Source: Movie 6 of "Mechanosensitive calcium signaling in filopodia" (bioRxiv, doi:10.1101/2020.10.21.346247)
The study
The authors use optical tweezers to pull on single filopodia of cultured cells through a microbead stuck near the tip, while imaging a calcium sensor, and test how different drugs, media and channel genotypes affect what is seen.

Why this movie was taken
It is one of the drug tests. The cell is a HEK-293 Piezo 1 knockout cell treated with 1 μM thapsigargin, a SERCA pump inhibitor used to empty intracellular calcium stores; cells were treated for 1 h beforehand and the drug stayed in the medium. Filopodia were induced by expressing mApple-myosin X (red). GCaMP6f (green) gets brighter when calcium rises. The bead is coated with concanavalin A and held in the optical trap; force comes from moving the stage with the cell away from the trap (about 5 nm/s in the general protocol). Left panel: bright field plus green and red; right panel: green only. The printed clock runs from 0 to 327 s, about 3 s per frame in this file. No scale bar is visible; the exact times when pulling starts or stops are not given.

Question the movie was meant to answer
With intracellular stores emptied, does the calcium sensor signal in the pulled filopodium and the nearby cell change over time, and if so where and when?

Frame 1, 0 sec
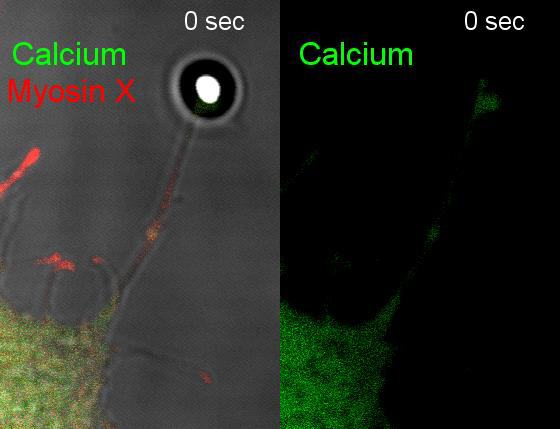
A HEK-293 cell extends a filopodium, a membrane tube normally supported by a bundle of parallel actin filaments, out to a concanavalin A bead that grips glycoproteins on its surface near the tip. Myosin X walks toward the growing ends of the actin, so it collects at the tips of the untethered filopodia nearby; in the tethered one it is spread faintly along the shaft, with a small cluster partway along. Moving the cell away from the trapped bead will load membrane, actin and their links to the adhesion.

Cytosolic calcium is normally kept low by pumps, so entry through plasma-membrane channels or release from the ER makes GCaMP6f brighten. Here Piezo1 is absent and an hour of thapsigargin should have left the ER largely empty, so a rise under pull would point to entry through another channel. Emptied stores can also open store-operated channels, which may already raise the baseline.

At this moment the cell looks to be at baseline: GCaMP6f is moderate and fairly even in the cell body, very faint along the shaft, and stronger at the mid-shaft cluster and beneath the bead. Those spots probably hold more cytoplasm, and so more sensor; one frame cannot separate that from higher calcium.

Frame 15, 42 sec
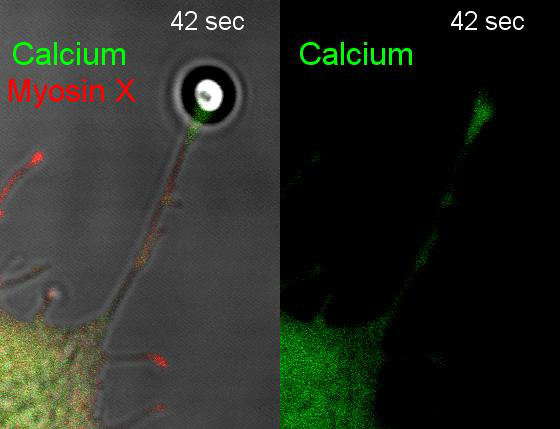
The filopodium comes under rising load, and its bead-bound end is the first place where the calcium signal grows. The bead is drawn steadily toward the cell, as expected if the tether pulls it off the trap centre. The cell margin moves back only slightly more than the bead, so the tether straightens but hardly lengthens. The mid-shaft cluster, by contrast, slides cellward about five times as far as the bead while the side spur keeps its distance from the bead. The cluster thus moves relative to both ends, probably by retrograde actin flow, which carries myosin X patches rearward in other bead-held filopodia [PMC6689027].

GCaMP6f under the bead strengthens gradually to 30 s, jumps at 33-36 s, when it reaches into the adjoining shaft, and has fallen back by about a quarter at 42 s. The cell body shows no sensor-specific rise, so a wave arriving from it is unlikely. With Piezo1 absent and stores probably empty, local entry through another membrane channel is plausible. Myosin X does not clearly build up there, but it is no volume marker: cytoplasm drawn around the bead, or a focus shift as the bead moves, could contribute. The cluster spreads along the shaft, more like redistributed cytoplasm.

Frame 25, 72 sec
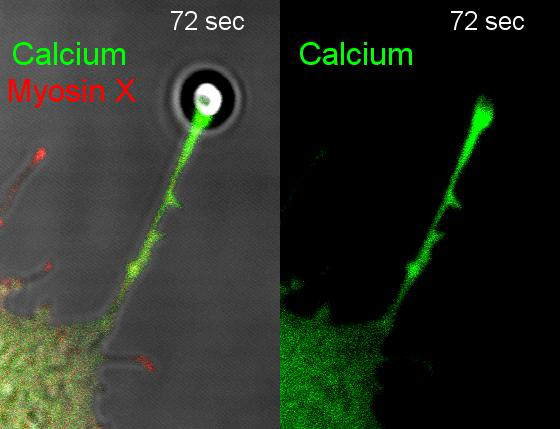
Calcium has now risen along the whole tethered filopodium, starting at the bead. Until 63 s the GCaMP6f signal at the bead-bound end waxes and wanes with an upward trend; at 66 s it strengthens toward the first spur, slips back at 69 s, and by 72 s fills the shaft, rising two- to fivefold there within one 3 s frame, brightest at the bead and fading toward the base. The cell body does not brighten and the untethered filopodia stay faint, so the source is local to the tether.

The simplest reading is calcium entry near the adhesion, spreading cellward by diffusion until the large, pump-rich cell body dilutes it. Because the shaft fills within one frame, channels opening along it could equally contribute. The bead and mid-shaft cluster keep shifting away from the trap, consistent with rising load. The shaft does not visibly widen, and the mApple-myosin X signal rises with GCaMP6f only slightly, by about what leakage of sensor light would give. Drawn-in cytoplasm or focus, raised earlier, therefore seem minor. If thapsigargin emptied the stores, neither they nor Piezo1 are required; which channel opens remains unknown.

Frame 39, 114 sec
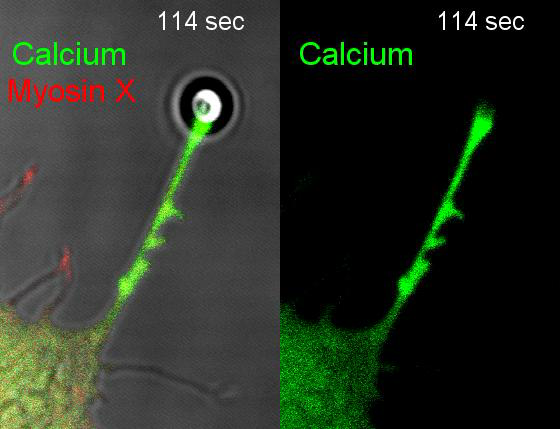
The tethered filopodium's calcium rise comes in pulses rather than as a steady climb, so the filling seen at 72 s was only a temporary peak. GCaMP6f drops along the shaft by 75-78 s, partly recovers by 87-90 s, and falls steeply at 93 s for a single frame. It is back by 96 s, and at 102 s the mid-shaft cluster and the shaft below it flare to their brightest so far. After a shallower dip near 108 s, the shaft is bright again as far as the cluster at 114 s. Each fall is deepest toward the cell, while the bead end stays brightest.

Entry probably varies as channels open and close. With SERCA blocked, plasma-membrane pumps, exchangers and diffusion into the cell would clear calcium between pulses; in so thin a tube this can evidently happen within 3 s. Myosin X along the shaft does not fade in step beyond what leaked sensor light explains, which argues against focus, and the bead shows no recoil during the falls. It shifts further cellward overall, suggesting load still rises.

The cell body shows no clear matching rise. A neighbouring untethered filopodium extends markedly, or tilts into focus, while staying faint in GCaMP6f, so protrusion alone does not produce this signal.

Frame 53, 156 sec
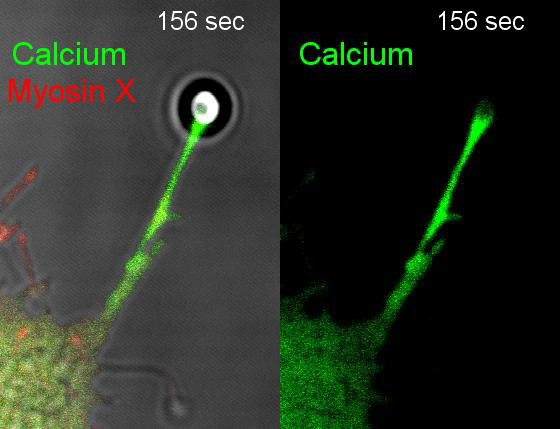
Calcium in the tethered filopodium now switches abruptly in both directions. GCaMP6f dips on the cell side at 120 s and returns at 123 s. At 129 s it collapses along most of the shaft within one 3 s frame, to roughly a fifth in the cluster, while the bead end loses only about 15%; by 132 s it is fully back as far as the cluster. It stays mostly high through 150 s and dims in the cellward part from 153 s. Both the fall and the recovery are too fast for these frames to resolve, so the movie cannot say which is faster. Myosin X remains in the shaft at the 129 s trough, so this is a calcium fall rather than lost focus.

The trough implies that entry along the shaft stopped briefly and that extrusion and diffusion can empty the tube within seconds. ER-driven oscillations normally need SERCA to refill the stores, so repeated pulses under thapsigargin favour re-entry across the plasma membrane. The cell body shows no matching rise.

Meanwhile the thick cluster and second spur's base slide cellward as the neck below the first spur thins. Retrograde actin flow or stretching of the tether could do this. The bead barely shifts and shows no recoil, so the attachment holds.

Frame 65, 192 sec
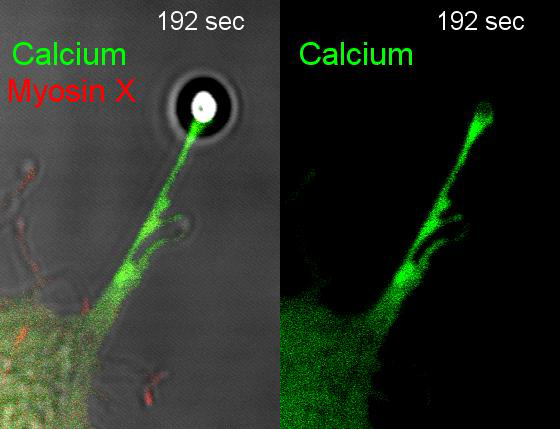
The tethered filopodium fires further calcium pulses, and the high-calcium zone now reaches further toward the cell. GCaMP6f is bright in the cluster and base at 159-162 s and weak there from 165 to 177 s, while the bead end stays bright. It more than doubles within one frame at 180 s, slips back at 183 s, and is strong again by 186-192 s, extending below the cluster into the base. The cell body shows no matching rise, as expected if its large volume dilutes the incoming calcium. Instead it dims by about 30% by 165 s, in GCaMP6f and myosin X alike, as its bright-field texture and the bead's image change; this is probably a change of focus or cell height, not a calcium fall.

The cluster becomes nearly as bright as the bead end. It is thick and holds more sensor, but channels there may also be contributing, so entry need not be confined to the bead.

The cluster and first spur slide further cellward while the bead barely moves, and the shaft near the bead looks thinner. Stretching or retrograde actin flow would both fit. The second spur lengthens and curves outward, probably by actin polymerization, though its sudden reach at 180 s may be partly calcium brightening or tilt into focus. Untethered filopodia carrying myosin X remain faint in GCaMP6f.

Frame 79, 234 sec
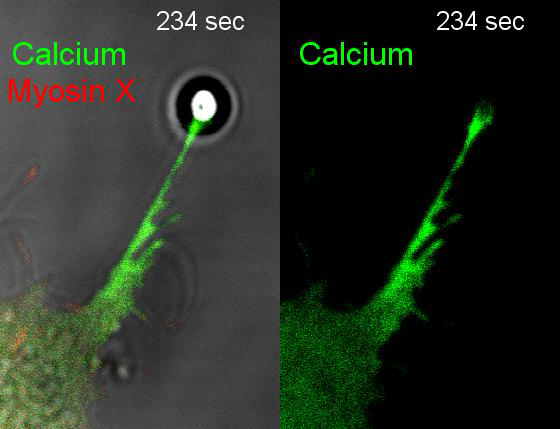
The base of the tethered filopodium is now where the calcium signal swings most. GCaMP6f is high there from 195 to 204 s, loses over a third within one frame at 207 s, recovers at 210 s, dips at 213 s, stays high at 216-222 s, ebbs to 228 s and rises again by 231-234 s, reaching the adjoining cell margin. These irregular swings, roughly 6-18 s apart and often as fast as the frames can show, favour repeated entry across the plasma membrane over store cycling, since SERCA is blocked.

The bead end stays bright throughout, and the shaft next to it thins and dims while the base brightens. Diffusion from the bead alone explains this poorly, so channels near the base are probably opening too, though more sensor in this thicker region exaggerates the swings. The cell body still shows no clear rise.

The base also broadens and sprouts short spikes, perhaps by local actin assembly, which calcium might influence, or because tension draws the margin into a cone. The second spur only seems to shorten: a defocused curved outline with myosin X at its end suggests that its outer part bent out of focus. The bead stays put, so attachment holds.

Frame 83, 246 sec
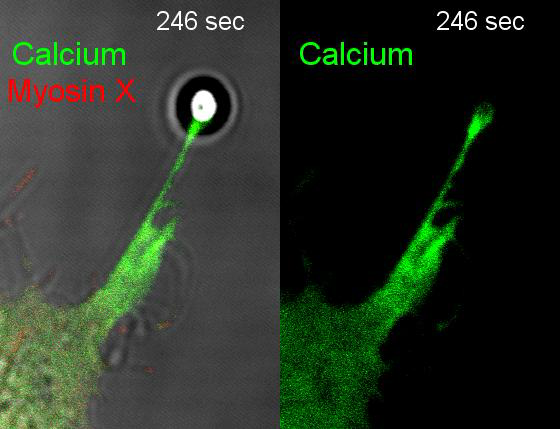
The base of the tethered filopodium is turning into a sheet. Between 234 and 246 s the membrane fills the gap between the shaft and the second spur, and its front advances along them toward the bead. This resembles a lamellipodial veil, probably pushed out by branched actin. Local calcium could promote that assembly, but tension drawing the margin into a cone remains possible.

GCaMP6f in the base dips mildly near 240 s, then strengthens by 243-246 s, most along the sheet's distal part and outer edge. The cell body beside the neck brightens by about a third and the deeper body by about a tenth, while myosin X there hardly changes; calcium may be starting to leak inward, although the margin is also reshaping. The sheet is brighter than the cell body, which is probably thicker, so added cytoplasm alone is a poor explanation. With stores probably empty, entry through channels in the sheet is plausible.

The shaft near the bead stays thin, and its bead end stays bright and attached. A myosin X-bearing tip beside the sheet now shows weak GCaMP6f, which fits an outer spur segment bent out of focus.

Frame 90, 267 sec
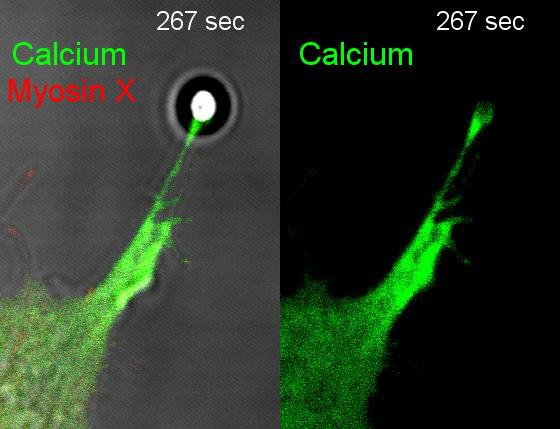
The sheet at the base of the tethered filopodium stops advancing toward the bead and folds along its outer edge, while calcium there climbs to its strongest pulse so far. GCaMP6f dips near the cell at 252-255 s, then builds along the outer edge from 258 s. Between 264 and 267 s it jumps across most of the base and, by about a third, in the cell body beside the neck. The deeper body rises by about a tenth in the same frame, with myosin X unchanged there, so some calcium is probably reaching it.

The outer edge becomes a refractile ridge by 258 s, probably a ruffle, and its extra thickness would raise the sensor signal. But the final jump comes with little further change in shape, so calcium itself probably rose, most simply through channels in the base if stores are empty. The ridge preceding the jump hints that folding could influence entry, but does not prove it.

A fine strand briefly links the sheet's corner to the defocused curved outline, supporting the bent-spur reading. The outline then disappears, by retraction or focus loss, leaving short spikes. The bead stays attached and does not visibly move.

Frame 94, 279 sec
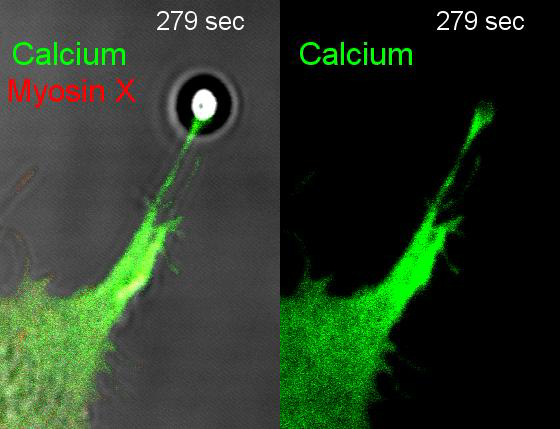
Calcium now spreads clearly from the base of the tethered filopodium into the cell body, a sharp step on top of the slow rise there since about 246 s. GCaMP6f falls in the cellward base at 270 s, while the sheet's outer edge stays bright. It then rebuilds through the sheet from 273 s, fills the neck by 276 s, and by 279 s has risen by about half in the body beside the neck and by about a quarter deeper in. Myosin X in the body rises only by about what leaked sensor light explains, so this is mainly calcium. The order and gradient suggest that entry in the base outpaces local clearance and calcium diffuses inward, although channels in the body membrane could also contribute.

Spikes along the adjoining cell margin become clear at 276-279 s, and untethered filopodia show slightly more GCaMP6f. Calcium or new protrusion could explain this, but some myosin X tips fade, so a small focus shift may contribute.

The sheet narrows and its dim patches fill in as the refractile ridge softens, probably as the ruffle folds back into a thicker cone, which would exaggerate the local signal. The bead stays attached.

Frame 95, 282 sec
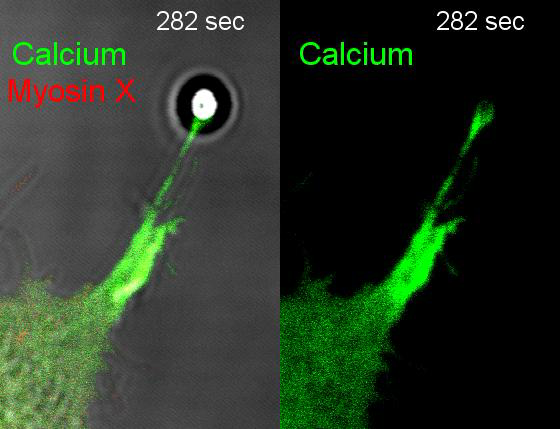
The calcium pulse at the base is already receding from its cellward side, and the sharp step in the cell body has reversed within one 3 s frame. GCaMP6f falls steeply in the neck and loses some strength in the middle of the sheet, while the thick outer edge and the bead end stay bright. This repeats the earlier pattern, in which the cellward part empties first. With SERCA blocked, plasma-membrane extrusion and dilution into the large cell body are the likely routes, while entry may continue in the outer edge, where thickness also adds signal.

The body falls most beside the neck and less deeper in, back to about its level at 270-273 s rather than to its earlier baseline. Myosin X in the body drops only by about what leaked sensor light explains, so the fall, like the rise at 279 s, is mainly calcium. Untethered filopodia and marginal spikes fade too, and the outline of a myosin X-bearing one changes in bright field, so a small focus shift may add to it. The inward spread was therefore brief: only one strong pulse reached the body, and it was cleared quickly.

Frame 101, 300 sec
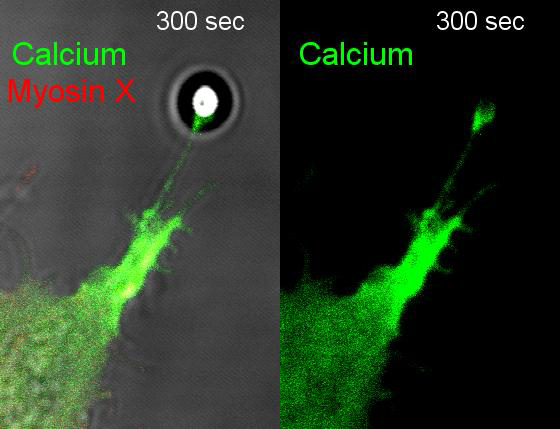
The base of the tethered filopodium holds calcium high instead of emptying again, so the retreat at 282 s was only a brief dip. GCaMP6f refills the neck from about 288 s, persists through 300 s, and by then spreads into the adjoining margin. The deeper cell body stays modestly raised, near its 270-273 s level, with no new sharp step. With stores probably empty, sustained entry through channels in the base, outpacing local extrusion, fits best. The near-saturated signal could hide smaller pulses.

A smooth lobe swells from the margin beside the neck from about 288 s and brightens by 300 s, probably by actin-driven protrusion, though a bleb is possible.

Meanwhile a bright swelling on the shaft slides steadily cellward and merges with the spiky front of the sheet, as retrograde actin flow would carry it. The shaft toward the bead thins and dims, leaving the bead-end signal almost isolated, so less sensor there, not only less calcium, may explain the fading. The bead moves back from the cell by about a sixth of the displacement it had gained, so tension in the tether is probably easing, but it stays attached. A thin spur lengthens from the sheet's outer corner, or comes into focus.

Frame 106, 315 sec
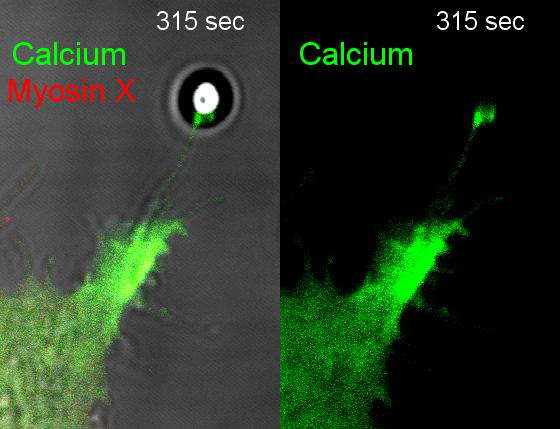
The base of the tethered filopodium spreads into a broader sheet, while its strongest calcium signal stays in the thick outer edge and a second, smaller surge enters the cell body. At 303 s GCaMP6f rises by about a quarter in the body beside the neck and about an eighth deeper in, and it then subsides only partly by 315 s. The neck dims by 306 s, recovers by 312 s and weakens again, suggesting that small pulses continue on a sustained rise.

The lobe seen at 300 s extends along the inner flank from 303 s and by 315 s forms an uneven fan joined to the sheet, which favours actin-driven lamellipodial spreading over a bleb. GCaMP6f is weaker in this fan than in the outer edge, probably in part because the fan is thin, so the edge's brightness need not mark a separate entry site.

The sheet's spiky front flattens and withdraws cellward, and the shaft fades further and bows near its base. The bead keeps returning from the cell and has now lost nearly half of its greatest displacement, so the tether has probably lost much of its tension, yet calcium stays high: the signal no longer tracks load simply. The bead end stays bright and attached.

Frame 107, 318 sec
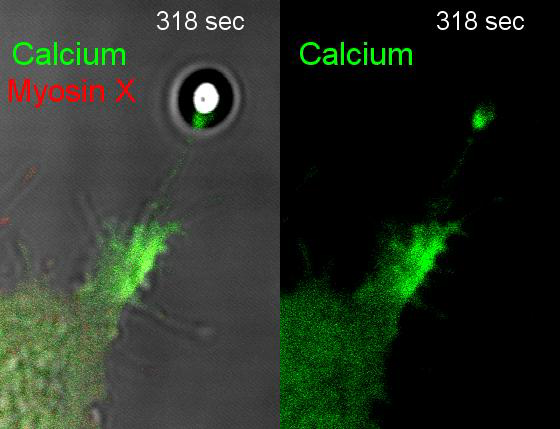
Calcium in the base of the tethered filopodium falls sharply within one 3 s frame, and the cell body falls with it. GCaMP6f drops most in the neck and adjoining margin, which now nearly match the cell body, and the fan dims too. The thick outer edge loses its near-saturated core but remains the brightest part of the base. The cell body loses nearly half its signal beside the neck and about a fifth deeper in, while myosin X there drops only by about what leaked sensor light explains. This fits calcium entry slackening while plasma-membrane extrusion and dilution into the cell body continue with SERCA blocked.

Focus may still exaggerate the fall in the thin sheet: filopodia beside the sheet and neck suddenly sharpen in bright field, too abruptly for growth, and the signal beneath the bead changes from two lobes to one compact spot. The exact depth is therefore uncertain, and the saturated core before the drop hides part of it. The sheet keeps its overall outline, and the bead stays attached without visible movement.

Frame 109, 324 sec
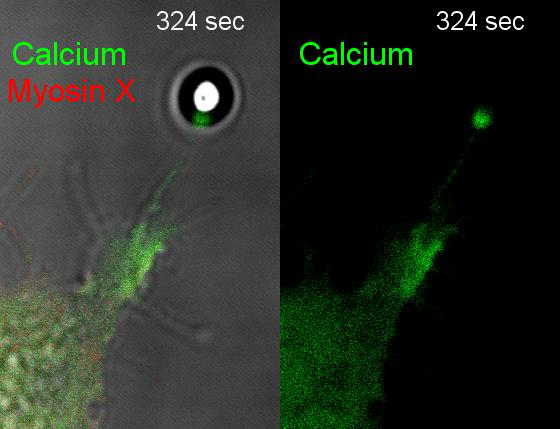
Calcium in the base of the tethered filopodium probably continues to fall, making the drop at 318 s more than a one-frame flicker. GCaMP6f weakens strongly by 321 s across the sheet, neck and thick outer edge, and again by 324 s, when the base has about half its 318 s signal. The edge is still the brightest part of the base, while the neck is now no brighter than the cell body. The body also keeps dimming, by about a sixth. If calcium entry has slackened, plasma-membrane extrusion and dilution into the body could produce this without SERCA, as in the earlier pulses.

The bead end also dims to a smaller, rounder spot. Reduced entry there is possible, but the scene is drifting through focus: untethered filopodia beside the sheet emerge abruptly in bright field, and a curved myosin X-bearing one appears at the margin. The size of the calcium fall is therefore uncertain. The shaft remains traceable and the bead only continues its slow return from the cell, so neither detachment nor a sudden loss of tension explains the dimming.

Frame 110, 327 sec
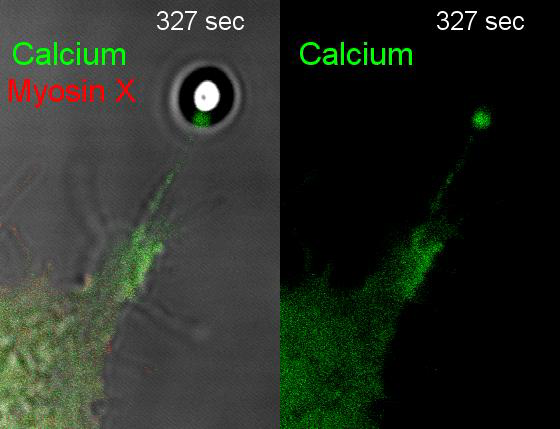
The base of the tethered filopodium ends the movie with calcium still above the cell body but declining. GCaMP6f weakens a little more along the thick outer edge and the sheet's distal corner, while the neck stays level with the body, the body has levelled off near its value before the sheet formed, and the bead end holds nearly steady. The decline fits slackened entry, with plasma-membrane extrusion and diffusion still clearing calcium. Focus still contributes: untethered filopodia blur again in bright field, and the tether's shaft looks slightly clearer, so this small step alone is weak evidence.

Over the whole movie, the signal rose first at the bead end as the bead was drawn off the trap, then pulsed along the shaft and became strongest in the spreading base. The body rose moderately from about 246 s, with a sharp peak at 279 s, and fell back after 315 s. The bead's displacement stopped growing near 150 s and more than half of it had reversed by the end, though it stays attached. If thapsigargin emptied the stores, neither ER release nor Piezo1 is needed, and entry through another plasma-membrane channel is most plausible. Store-operated entry remains possible, and without an unpulled control of this cell the movie cannot prove that force opened the channel.

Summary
A pulled filopodium is a thin membrane tube in which a small calcium influx can raise concentration strongly, whereas the large cell body dilutes it. At 0 s, GCaMP6f is faint along the shaft and moderate in the body. The bead end brightens first (33-36 s), and the whole shaft by 72 s, as the bead is drawn off the trap under rising load.

Calcium then pulses: the cellward shaft repeatedly empties and refills while the bead end stays bright. At 129 s most of the shaft goes dark for one frame and is back at 132 s, so both steps are faster than the 3 s sampling. From about 160 s the active zone shifts to the base. The base broadens into a sheet from 234 s, probably by actin assembly; its calcium jumps at 264-267 s and stays high at 288-315 s, even though the bead is by then returning toward the trap centre. The cell body rises moderately from about 246 s. Both fall from 318 s, the base remaining above the body at 327 s. Entry through non-Piezo1 membrane channels is the most plausible source; plasma-membrane pumps can clear calcium with stores empty [PMC11234650].

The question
Yes, the signal changes. It rises at the bead end (33-36 s), fills the filopodium (72 s), pulses along it (75-156 s), then is strongest in the base (267-315 s). The nearby cell also responds: the body climbs by about a third between 234 and 267 s, steps up sharply at 279 s and again less at 303 s, and returns to its earlier level by 327 s. The myosin X signal there does not rise in parallel, so this is mainly calcium. An earlier dimming of the body (about 153-165 s) affects both markers and is probably optical.

The movie answers where and when well, but the size of the final fall is uncertain because focus drifts. It does not show that stores were empty, that force caused the rise, or which channel opened. Companion movies help: in calcium-free medium a pulled filopodium shows no rise in shaft or tip, pointing to influx, and a filopodium carrying an untrapped bead stays dim, although a bead-free neighbour brightens spontaneously. L-type channels, which drive calcium entry at myosin X filopodium tips in cancer cells [PMC5146291], and store-operated entry, which produces filopodial oscillations in neurons [PMC3907062], are both candidates.

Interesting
1. The calcium hotspot moves from the bead end to the base, with irregular pulses roughly 6-20 s apart. This could mean that channels open at successive sites. I am confident of the shift, less so of the cause, because the thick base holds more sensor. Faster imaging with a co-expressed volume marker, with external calcium removed and restored, would test it.

2. The base spreads into a sheet where calcium is highest. Calcium may promote actin assembly, or folding may promote entry; the ridge at 258 s precedes the 267 s jump. The spreading is clear, the causal direction unknown. Arp2/3 inhibition, or local calcium uncaging without pulling, would separate these.

3. Calcium in the base stays high until 315 s while the bead gives back nearly half its displacement, and the shaft thins to a faint strand. The filopodium may be turning into a membrane tether as its actin flows back, which is common with concanavalin A beads [PMC6689027]; entry at the base would then no longer depend on tip tension. Confidence is low. An actin marker with a force trace would test it.

